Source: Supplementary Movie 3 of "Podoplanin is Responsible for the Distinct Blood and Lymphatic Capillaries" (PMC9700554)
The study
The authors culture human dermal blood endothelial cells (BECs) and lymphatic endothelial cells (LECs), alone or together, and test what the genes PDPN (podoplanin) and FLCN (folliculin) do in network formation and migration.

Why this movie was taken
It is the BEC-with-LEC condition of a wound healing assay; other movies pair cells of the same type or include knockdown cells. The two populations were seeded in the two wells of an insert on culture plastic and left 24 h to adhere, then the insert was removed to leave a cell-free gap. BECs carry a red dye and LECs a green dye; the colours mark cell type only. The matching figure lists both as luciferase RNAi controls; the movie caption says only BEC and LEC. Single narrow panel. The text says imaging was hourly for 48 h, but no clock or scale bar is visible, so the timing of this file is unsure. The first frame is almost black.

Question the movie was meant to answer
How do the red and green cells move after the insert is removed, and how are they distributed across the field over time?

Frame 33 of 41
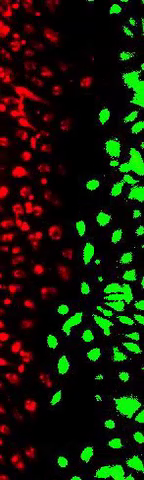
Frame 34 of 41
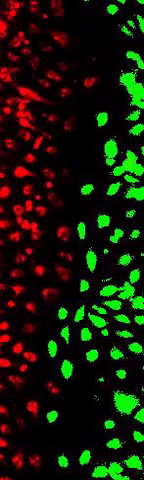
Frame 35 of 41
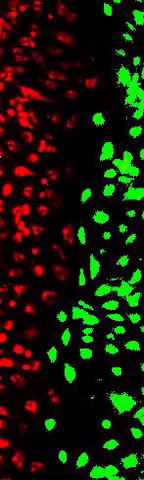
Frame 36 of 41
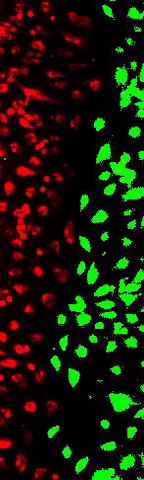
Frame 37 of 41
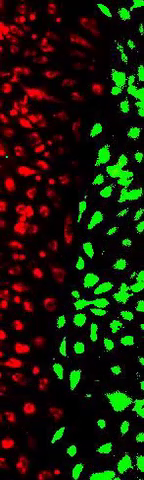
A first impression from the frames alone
Two closely related endothelia close the gap but stay unmixed along a narrow uneven border. In the frames, BECs and LECs come within a few percent of the field's width at many points. Even so, no cell of either type becomes surrounded by the other by frame 41, although both kinds of cell move individually and pass freely among their own kind. The notes report that fronts of one cell type cross in comparable movies and that folliculin-knockdown BECs cross LEC fronts more. This suggests, as inference, a cell-type-dependent boundary rule such as heterotypic contact inhibition, Eph–ephrin-like repulsion, or stronger adhesion between like cells. Simple jamming at matched density remains possible.

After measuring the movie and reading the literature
Blood and lymph cells meet but stay separate
Blood-vessel and lymph-vessel lining cells move towards each other and barely mix by the end of the movie (190 of 193 cells on their own side), which the paper already reports, but they meet so late that this movie cannot be told apart from the lymph-with-lymph control at the same time after contact.

The test this interpretation needs, replicates scored at equal time after contact, cannot be run here, and the single-movie version came out against a clear verdict: the blood-lymphatic movie is not separable from lymphatic-lymphatic.

The core observation holds. As blood (red) and lymphatic (green) endothelial cells approach, 190 of 193 cells in frame 41 lie on their own side of the border, and all 159 do at frame 35. Fronts meet in 10 of 12 bands, frames 28-39. The strict clause that no cell is surrounded needs narrowing. One of 193 cells is marginally enclosed in frame 41, a blood cell between two lymphatic groups, one edge cell has only opposite-type neighbours, and one spot in a green cluster carries unexplained red signal. Free movement among like cells was not tested.

Timing weakens the interpretation. Fronts meet at a median of frame 35 of 41 here, but at 18.5 in blood-blood and 23.5 in lymphatic-lymphatic, so comparing last frames is unfair. Six frames after median contact, misplaced cells number 3 of 193 for blood-lymphatic, 7 of 194 for lymphatic-lymphatic and 16 of 194 for blood-blood. Band-wise, the blood-blood difference holds across contact criteria (p 0.001-0.024) and the lymphatic-lymphatic one does not (p 0.07-0.26); the FLCN-knockdown movie is not separable either (p 0.08-0.22). Bands of one movie are not replicates. Jamming is unlikely, since this border is no denser than the controls.

What is seen is a clean border and a late meeting. Recognition, repulsion and adhesion are all untested here.

The paper reports this directly. It names Movie 3, a clear boundary and turning on contact, and attributes them to podoplanin. Fig 5f,g plots replicated overlap scores, lowest for the mixed pair and higher after knockdown; I opened all Fig 5 panels. The same group's re-analysis, PMC10258918, gives a border fractal dimension of about 1.05 against 1.25 for like pairs. Eph-ephrin border sharpening in this assay design is known in other cells (PMC5550979).

What remains new is a caution, not a finding. The text says wounds closed around 24 h with no difference, yet this movie meets later than its controls, and the 16 h and 35 h panels of Fig 5b look swapped (a check against). Whether the replicates share the delay is unknown. The finding is the source paper's headline and scores low.

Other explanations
The rivals overlap, so these do not sum to 1. (a) Late contact alone accounts for this movie's clean border: about 35%. For: LEC-LEC not separable at equal lag; enclosed cells at lag 6 are 1 of 193 v 3 of 194. Against: BEC-BEC 8 of 194 at lag 6, and higher misplacement at every matched lag. (b) BECs invade more than LECs whatever they meet, with no heterotypic rule: about 20%. For: BEC-BEC exceeds LEC-LEC. Against: Fig 5f puts BEC-LEC below both like pairs. (c) Jamming: about 5%. Movie 3 is not denser at its border (4.0-4.4 cells per 50-px window per band, LEC-LEC 4.6-4.8, BEC-BEC 5.0-5.2), but the difference from LEC-LEC is small and low density could itself reduce crossing counts. (d) Green clipping hides overlapped BECs: about 10% as a contributor; the red-bearing spot in a green cluster fits it, but the control movies are clipped too. (e) Eph-ephrin repulsion or cadherin differences as the molecular cause: no test possible here.

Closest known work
PMC9700554 (opened, source): same movie, observation and conclusion; nothing in the finding is new beyond it. PMC10258918 (opened): same group, re-analysing the published data; sharp BEC-LEC boundary, fractal dimension about 1.05 against about 1.25 for like pairs, read after gap closure and within 24 h; differs in metric and model. PMC5550979 (opened): EphB2 v ephrinB1 HEK293 cells in a barrier-removal assay; like-like borders stay ragged, unlike borders sharpen 3-4 h after contact; same assay logic, other cells and molecules. PMC7478896 (search abstract only): EphrinB2-EphB4 in LEC junctions, not BEC-LEC sorting. Left as new: only the methodological caution about contact time.

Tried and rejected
An Otsu threshold missed dim red front cells, so a low local threshold was used; 25 and 40 gave nearly the same Movie 3 result. Contact criteria of 14, 18 and 22 px gave p 0.26, 0.07, 0.19 v LEC-LEC; 0.024, 0.001, 0.004 v BEC-BEC; 0.12, 0.08, 0.22 v Movie 4; 0.045, 0.005, 0.009 v Movie 5. My earlier view that the yellow spot was not a hidden red cell was too strong: its red exceeds other green interiors and it stays unresolved. Movies 4 and 5 carry debris, dye overlap and other display scaling, so their counts are not effect sizes. End-of-movie comparisons were set aside as unfair because contact times differ. Direction changes on contact were not tracked.

